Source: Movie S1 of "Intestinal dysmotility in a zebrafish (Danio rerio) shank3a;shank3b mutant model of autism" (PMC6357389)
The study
The authors used CRISPR/Cas9 to make C-terminal frameshift mutations in zebrafish shank3a and shank3b, as a model of Phelan-McDermid syndrome, and test digestive tract structure and function in larvae.

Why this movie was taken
It is the mutant example for the digestive transit assay; a wild-type larva is shown in a separate movie. A living 7-day-old shank3abΔC+/− larva was fed egg yolk emulsion mixed with 6 µm fluorescent microspheres, chosen for high fluorescent gut content, and embedded in low melt agarose. Green is the fluorescent microspheres (gut content); grey is the larva's body. Single panel; the caption refers to the region near the junction of intestinal bulb and upper intestine. Orientation was changed in processing and is not labelled. The caption gives one z-stack per minute, played at 5 frames per second; the methods instead say one image every 10 s for 6 h, so true timing is unsure. The file contains many repeated frames. No clock or scale bar is visible in the frames supplied.

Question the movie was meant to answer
How do the gut wall and the swallowed microspheres move over time in a shank3abΔC+/− larva?

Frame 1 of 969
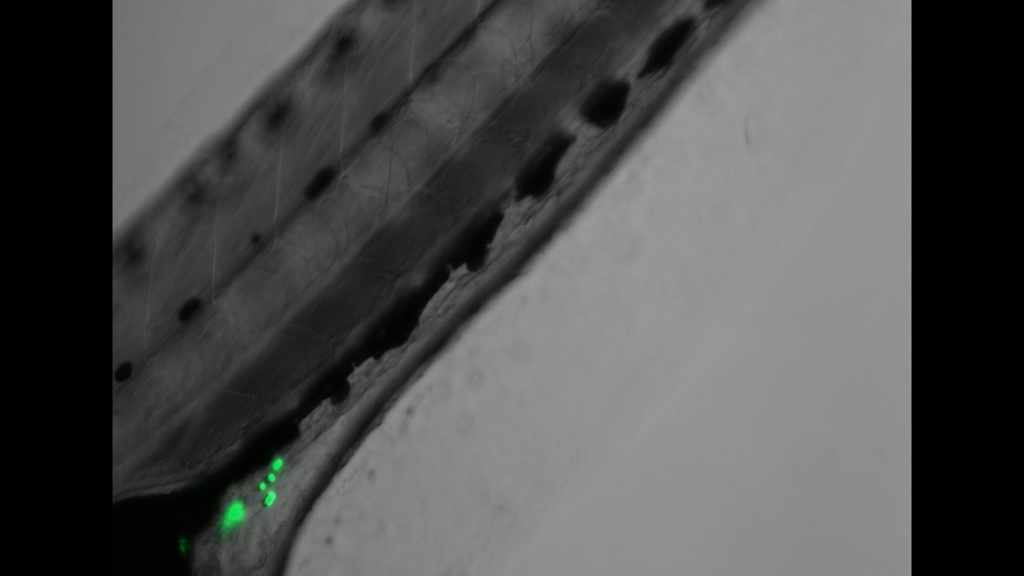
The gut of this 7-day-old larva is a simple tube without a stomach: a wide intestinal bulb that narrows into the intestine and runs to the vent. It lies along the belly beneath the trunk muscle and a row of melanophores, whose melanin blocks the light. The bulb end is probably toward the broad, heavily pigmented region and the tail toward the narrowing trunk.

In zebrafish larvae generally, an epithelium lines the lumen, and smooth muscle around it contracts in waves paced by interstitial cells of Cajal and tuned by enteric neurons and serotonin-releasing enteroendocrine cells. Waves starting near the bulb–intestine junction can run headward, mixing food, or tailward, moving it on. Shank3 scaffolds receptors at synapses, so its truncation could plausibly disturb enteric signalling or the gut's sensory cells. The beads are inert, so their movement will report how the wall pushes its contents.

At this moment the larva holds its visible beads near the presumed junction: one bright clump, several separate beads just beyond it, and a faint signal beside the pigment. The slender intestine farther tailward shows none, and its wall is finely folded. A single frame cannot tell whether this gut is contracting or resting, or whether the beads are delayed.

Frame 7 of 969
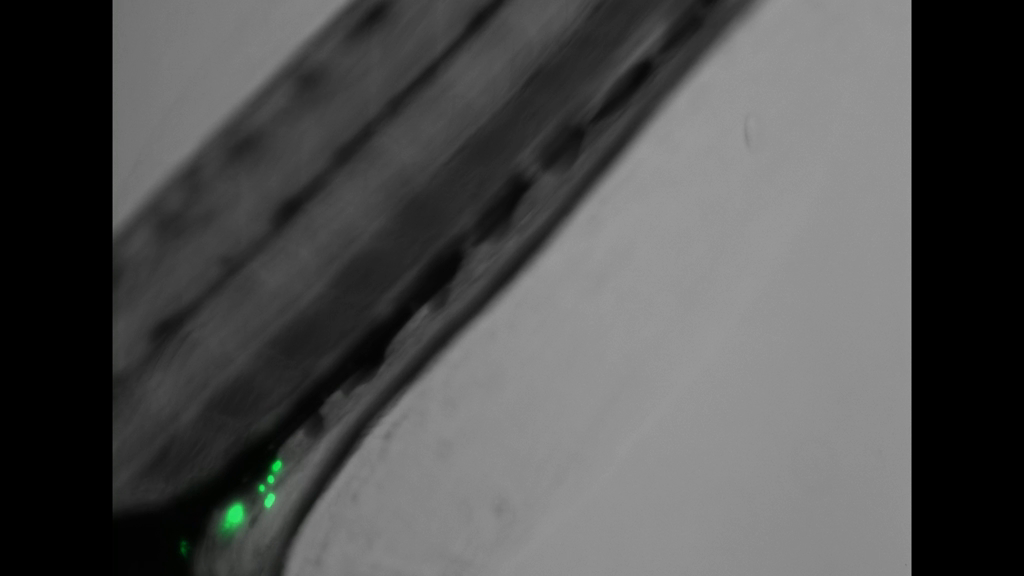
The gut has not moved its contents over this interval. The clump, the separate beads beyond it and the faint signal beside the pigment keep nearly the same arrangement, and no bead has entered the slender intestine. A strong propulsive or mixing wave through this stretch would probably have reshuffled them, so the wall here may be resting between waves or contracting too weakly to carry its load. With so few frames and uncertain timing, this cannot be called a mutant defect.

The trunk looks very different, but probably not because of gut activity. The melanophores appear displaced headward and reshaped while the beads and the belly outline stay put, and the muscle and gut folds lose their sharpness. Melanophores would not crawl together like this; a different focal depth, perhaps nearer the other flank's pigment, explains it better than a body twitch, which should have carried the beads along. The lost folds therefore cannot be read as the wall relaxing.

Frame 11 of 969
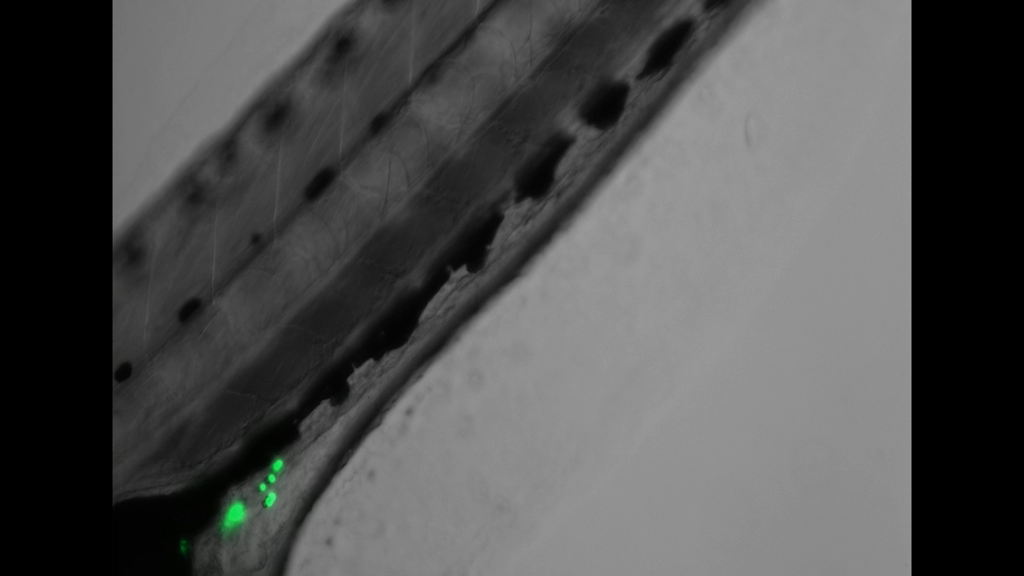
The gut still holds its contents in place. The bright clump, the separate beads just beyond it and the faint signal beside the pigment keep their arrangement, and the slender intestine tailward remains free of beads. The muscle here has produced no net transport. It may be between waves, or squeezing too weakly or too briefly to be caught at these sampled moments; unchanged positions cannot separate these.

The larva's trunk is sharp again: the melanophores are back at their earlier places tailward, with crisp edges, and the myotome boundaries and fine folds of the gut wall have reappeared. A reversal this complete, with the beads never shifting, strengthens the view that the earlier change was of focal depth, not a twitch or pigment-cell movement. The folds therefore probably persisted throughout, and their return is not evidence of a contraction. In this lightly filled stretch they would fit a nearly collapsed lumen.

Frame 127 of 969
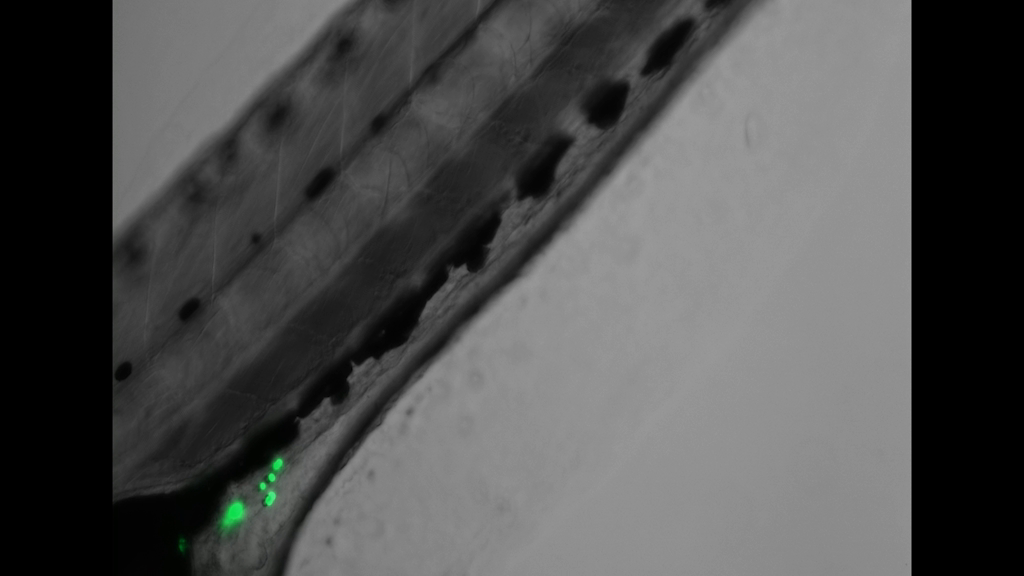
The gut still retains its beads near the presumed bulb–intestine junction, with no net transport over this longer stretch. The clump and each separate bead keep their spacing at every sampled moment, shifting no more than the whole larva does, and the slender intestine remains free of beads. Even back-and-forth mixing would usually leave neighbouring beads rearranged, so strong flow through this pocket is unlikely. The beads are probably held in mucus or yolk residue, or lodged between epithelial folds, where a weak contraction could pass without carrying them.

A brief pause between waves becomes a less comfortable explanation, but repeated frames and uncertain timing hide how long the gut has really been still. Immobile beads also cannot show whether the muscle is inactive or its contractions simply fail to grip these contents.

The ventral melanophore band gains a tiny pale gap, perhaps from slight melanosome redistribution or a small focal change; it says nothing about motility.

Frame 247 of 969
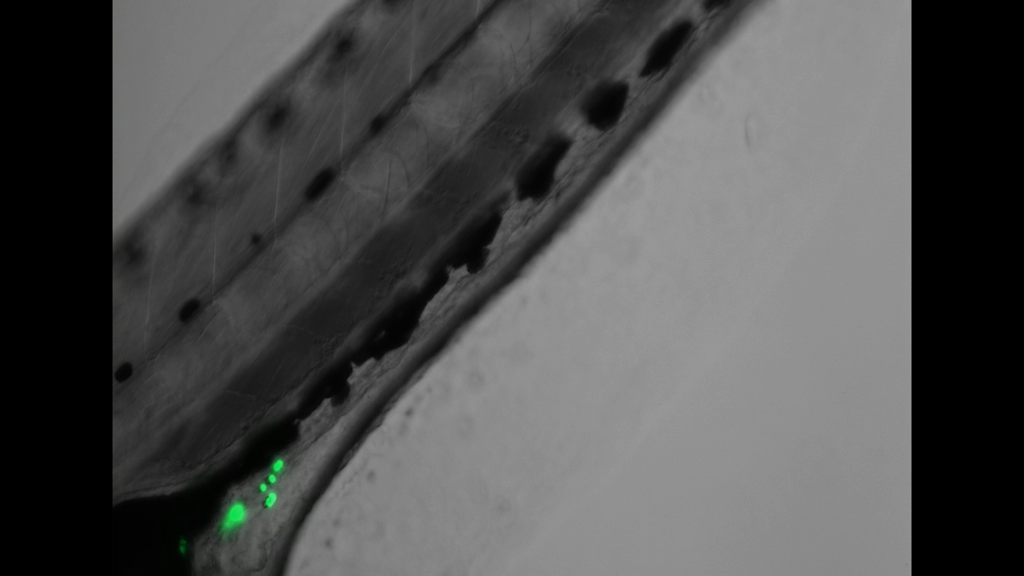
The gut still moves none of its contents onward. The clump and its neighbouring beads keep their order and nearly the same spacing at every sampled moment, and none enters the slender intestine. The clump, the beads and the faint signal beside the pigment settle very slightly in a common direction, by an amount close to the drift of the body. This looks more like a small shift of the larva or its focus than a wave, which would displace beads unevenly along the tube.

The fine folds of the intestinal wall also persist, with no travelling constriction visible. This favours retention in mucus, food residue or folds, under a wall that is quiet or contracting too weakly to dislodge the beads. Brief contractions between sampled moments remain possible. The arrest fits slow transit, but the movie alone cannot trace it to truncated Shank3 in neurons or enteroendocrine cells.

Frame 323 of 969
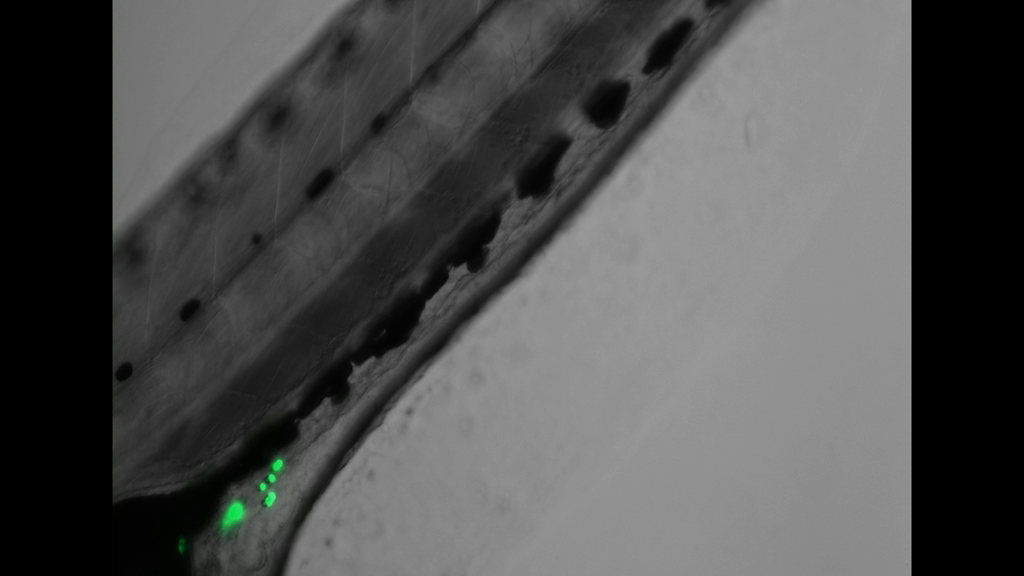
The gut continues to hold its load, with no propulsion or mixing visible. The clump and separate beads keep their order and almost the same spacing, and the intestine tailward still has no visible beads and shows no travelling constriction.

The clump, its neighbours and the faint signal beside the pigment ease very slowly toward the back together, by roughly a tenth of a bead's width or a little more, undoing the small settling toward the belly described in the last note. The gut texture on the belly side of the clump eases the same way, while the flank melanophores stay essentially in place. This would fit slow relaxation of the gut or belly after that settling, or slow drift of the imaged plane, better than transport, which should run along the tube. Fluid driven by a wave should separate loose beads, so their common shift supports the idea that they are held in one mass of mucus or food residue, or against the wall.

This prolongs the apparent stasis, but still cannot distinguish weak muscle activity from contents that the wall fails to grip.

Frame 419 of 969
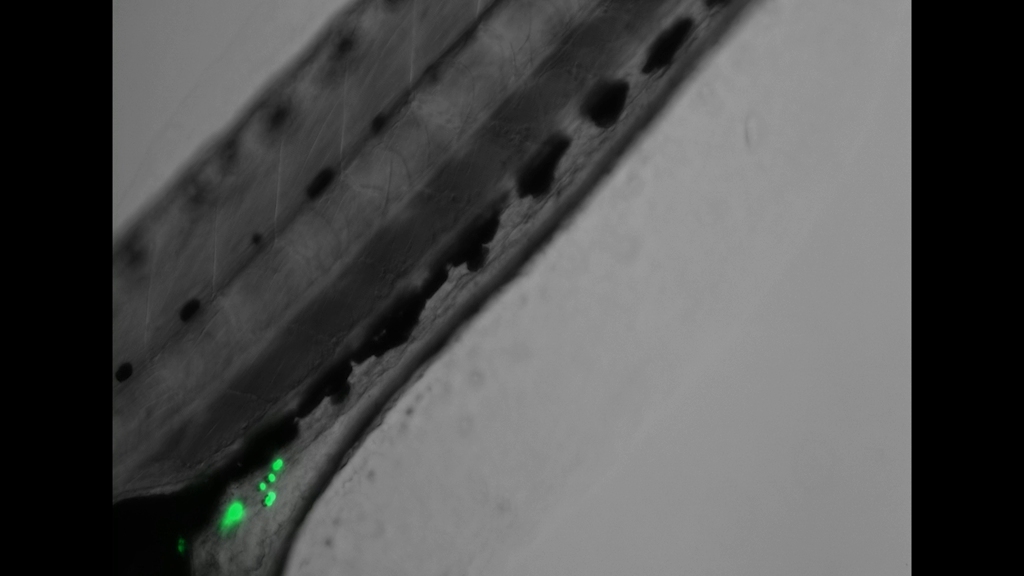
The gut shows no visible transport or mixing over this interval. The clump, the separate beads and the faint signal beside the pigment keep their places and spacing at each sampled moment, apart from small back-and-forth jitter, and the intestine tailward has neither beads nor a travelling constriction. The slight easing toward the back noted before has almost stopped, which fits a small settling that has now relaxed rather than a steadily changing wall tone.

Stasis this long still favours beads held in mucus, food residue or folds, beside a wall that is quiet or too weak to dislodge them. A further possibility is that some beads stick to the skin rather than lie in the lumen, since this flat view does not show their depth. Such beads would stay still however well the gut worked, so their arrest alone cannot measure smooth-muscle or enteric nerve function.

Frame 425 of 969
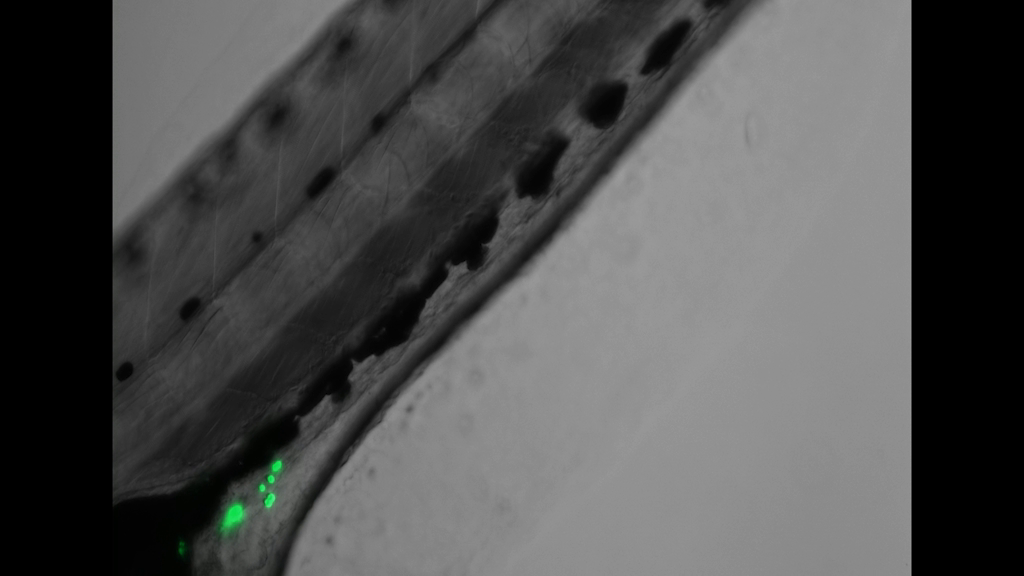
The gut still neither propels nor mixes its visible contents, but its beads make one small, abrupt step. The clump, the separate beads and the faint signal beside the pigment shift together headward and toward the belly, by about a sixth to a third of a bead's width, without changing order or appreciably altering their spacing.

The melanophores do not share this step: the band above the intestine appears to move slightly tailward and toward the back instead, the flank cells hardly move, and specks just outside the belly appear displaced as well. At the same moment the oblique muscle fibres sharpen while the gut folds blur, so the body image has changed mainly because the focal plane moved. The bead step itself may be the same optical change or a small settling of the belly. A gut wave is less likely, since it should travel along the tube and squeeze or separate beads, not carry all of them equally. The shared step still fits beads held fast in the lumen or attached to the skin.

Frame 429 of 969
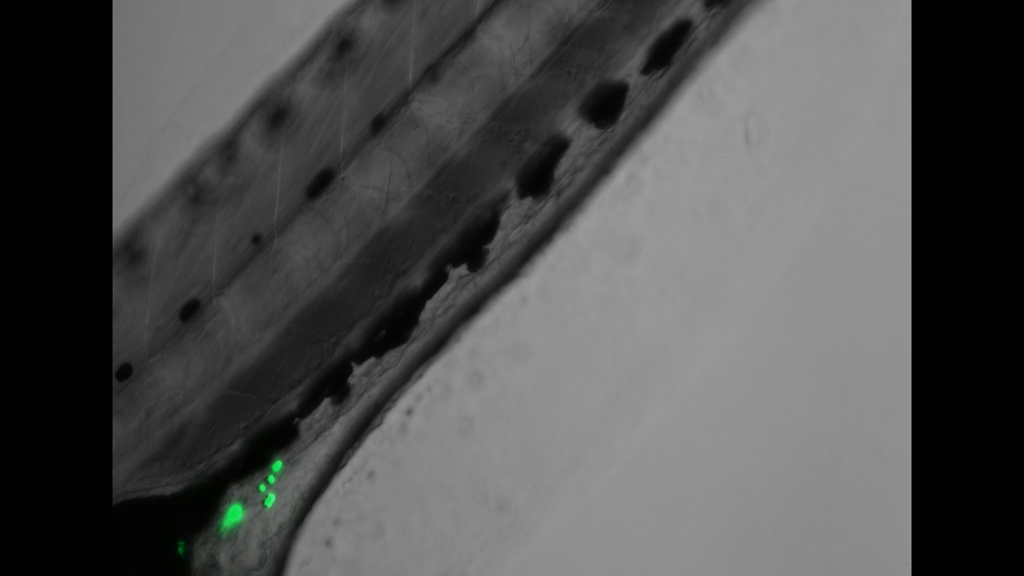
The gut stays still. The clump, the separate beads and the faint signal beside the pigment largely hold the new position they took at the last note, keeping their spacing, although the clump and the faint signal ease slightly toward the back. No constriction travels through the finely folded wall.

The body image, in contrast, returns to what it was. The oblique muscle fibres become less distinct again, the gut folds regain their sharpness, and the melanophore band and the specks outside the belly go back to their earlier places. Such a brief, complete reversal fits a passing focal slip better than a muscle twitch.

Because the beads keep their step as the rest recovers, the two changes need not share a cause. If the belly did settle slightly in the agarose, it has not sprung back; a lasting change in the depth at which the beads are recorded would look the same. Nothing here adds evidence of gut contraction.

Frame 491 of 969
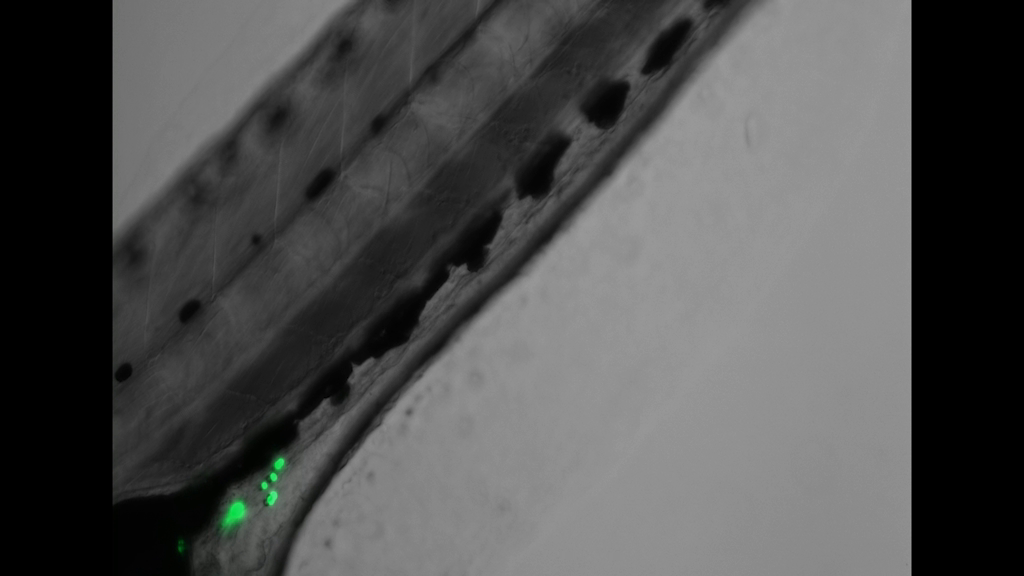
The gut still shows no clear propulsion or mixing, although its beads appear to creep very slightly tailward. The clump and separate beads make this shift together and gradually, by less than about half a bead's width, keeping their order and spacing, while the flank melanophores stay almost in place. No bead enters the slender intestine, and no constriction crosses its folded wall.

A contraction wave would normally arrive and pass, moving loose beads unequally. This slow, shared creep better fits contents held as one mass, or tissue slowly easing back after the earlier headward adjustment. Even that is uncertain, because small dark outlines, probably the beads' own transmitted-light shadows, now show more clearly beside the fluorescent spots, so part of the shift may be an offset between channels. The drift is therefore not good evidence that the mutant gut has resumed transport, and it still cannot separate weak muscle from contents that are stuck.

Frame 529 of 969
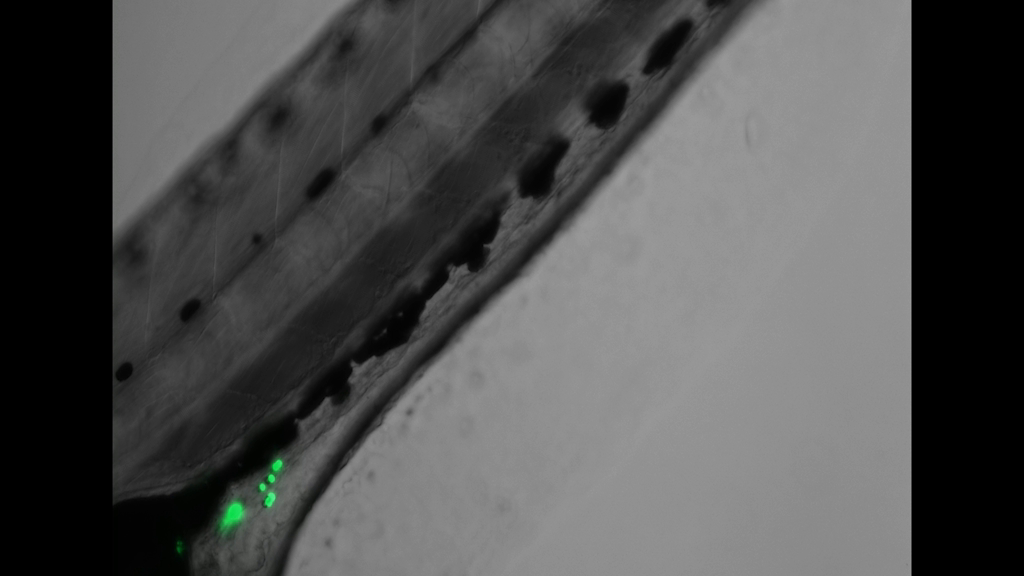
The gut still carries nothing onward, and the slight tailward creep of the last note has now reversed. The clump, the separate beads and the faint signal beside the pigment edge headward together by a fraction of a bead's width, with their order and spacing kept, so the earlier creep should not be read as renewed transport or as tissue steadily easing back. Small reversible shifts of the whole group fit a slight movement of the tissue or a drift between channels better than flow in the lumen. The intestine tailward stays free of beads, its folds persist, and no constriction crosses them.

The ventral melanophores shift minutely toward the belly, and small pale gaps open in their band and remain. The muscle fibres and gut folds keep about the same sharpness meanwhile, so a general focal change is less likely than a slight aggregation of melanosomes thinning the pigment there, or a small local roll. None of these reports muscle or enteric nerve activity.

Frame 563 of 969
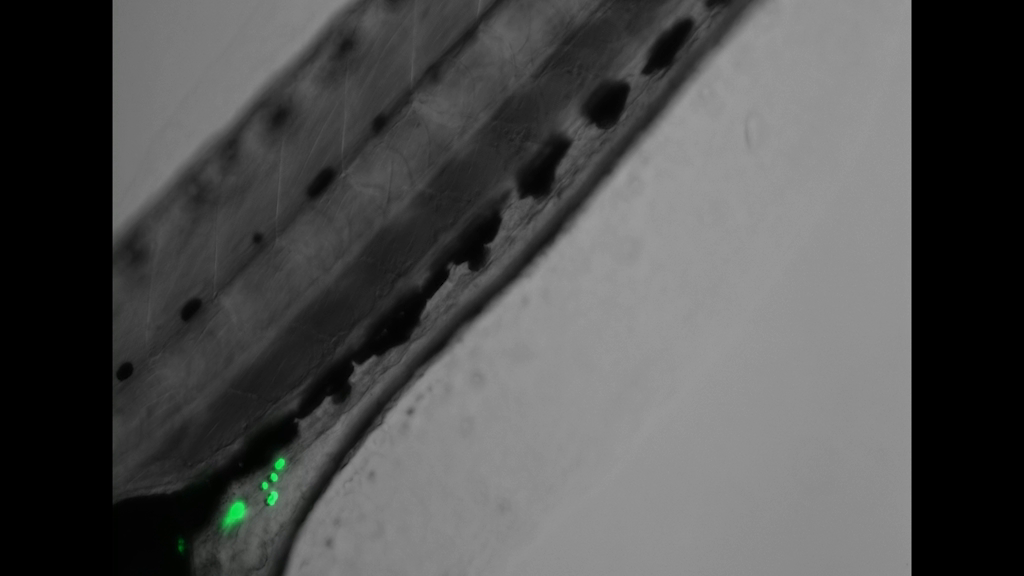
The gut still propels and mixes nothing, and the beads' slight headward shift has now reversed again. The clump, the separate beads and the faint signal beside the pigment jitter about one place for most of the interval, then step tailward together at its end, keeping their order. The clump and separate beads step by about a third of a bead's width and the faint signal by less. No bead enters the slender intestine, and no constriction crosses its folded wall.

The tissue makes the same step, more weakly: the gut texture beside the beads and the ventral melanophore band move tailward, the flank cells less, while a fixed mark in the agarose stays put. A slight shift or roll of the larva's belly therefore explains at least part of the bead step better than flow in the lumen.

The pale gaps in the melanophore band fade over several sampled moments before the beads step, so one movement need not cause both. Melanosomes spreading back within these cells would fit that gradual fading, though local focus is not excluded.

Such back-and-forth displacement without any rearrangement still fits beads held fast, and says little about the strength of the gut muscle.

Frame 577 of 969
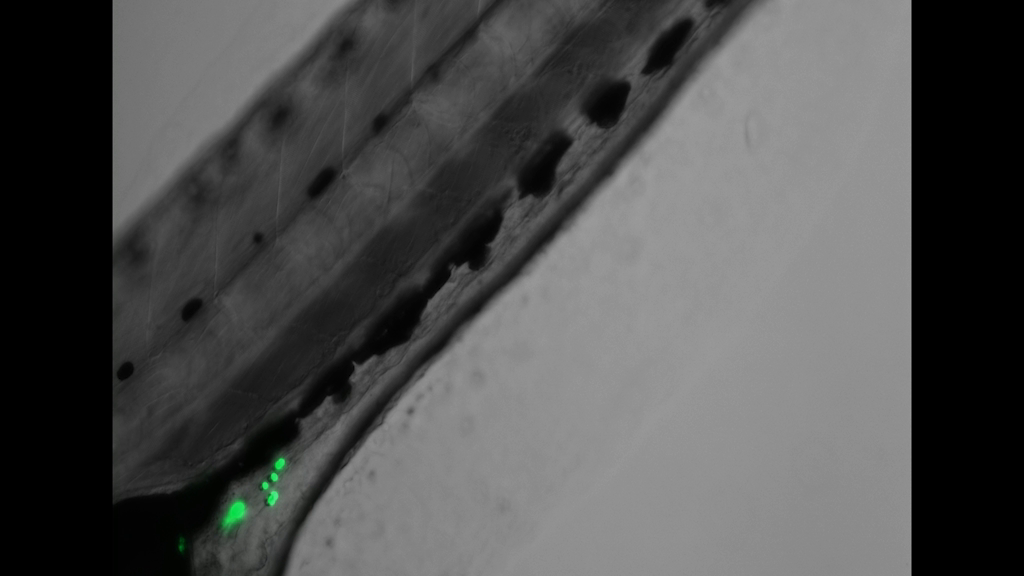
The gut still neither propels nor mixes its contents, and the small tailward step of the last note neither continues nor reverses. The clump, the separate beads and the faint signal beside the pigment keep their places and spacing, and no bead enters the slender intestine.

The only hint of change lies in that bead-free stretch, where a few folds beside the ventral melanophores become slightly more distinct and seem subtly rearranged, while the pigment cells and belly outline barely move. A small change in smooth-muscle tone could crease a nearly collapsed wall this way without moving anything along it. However, the deeper trunk texture also changes slightly, so a small focal change is at least as likely. No constriction travels along the tube, so this is not evidence of a wave. It is a reminder that beads confined to one pocket cannot report weak wall activity farther tailward.

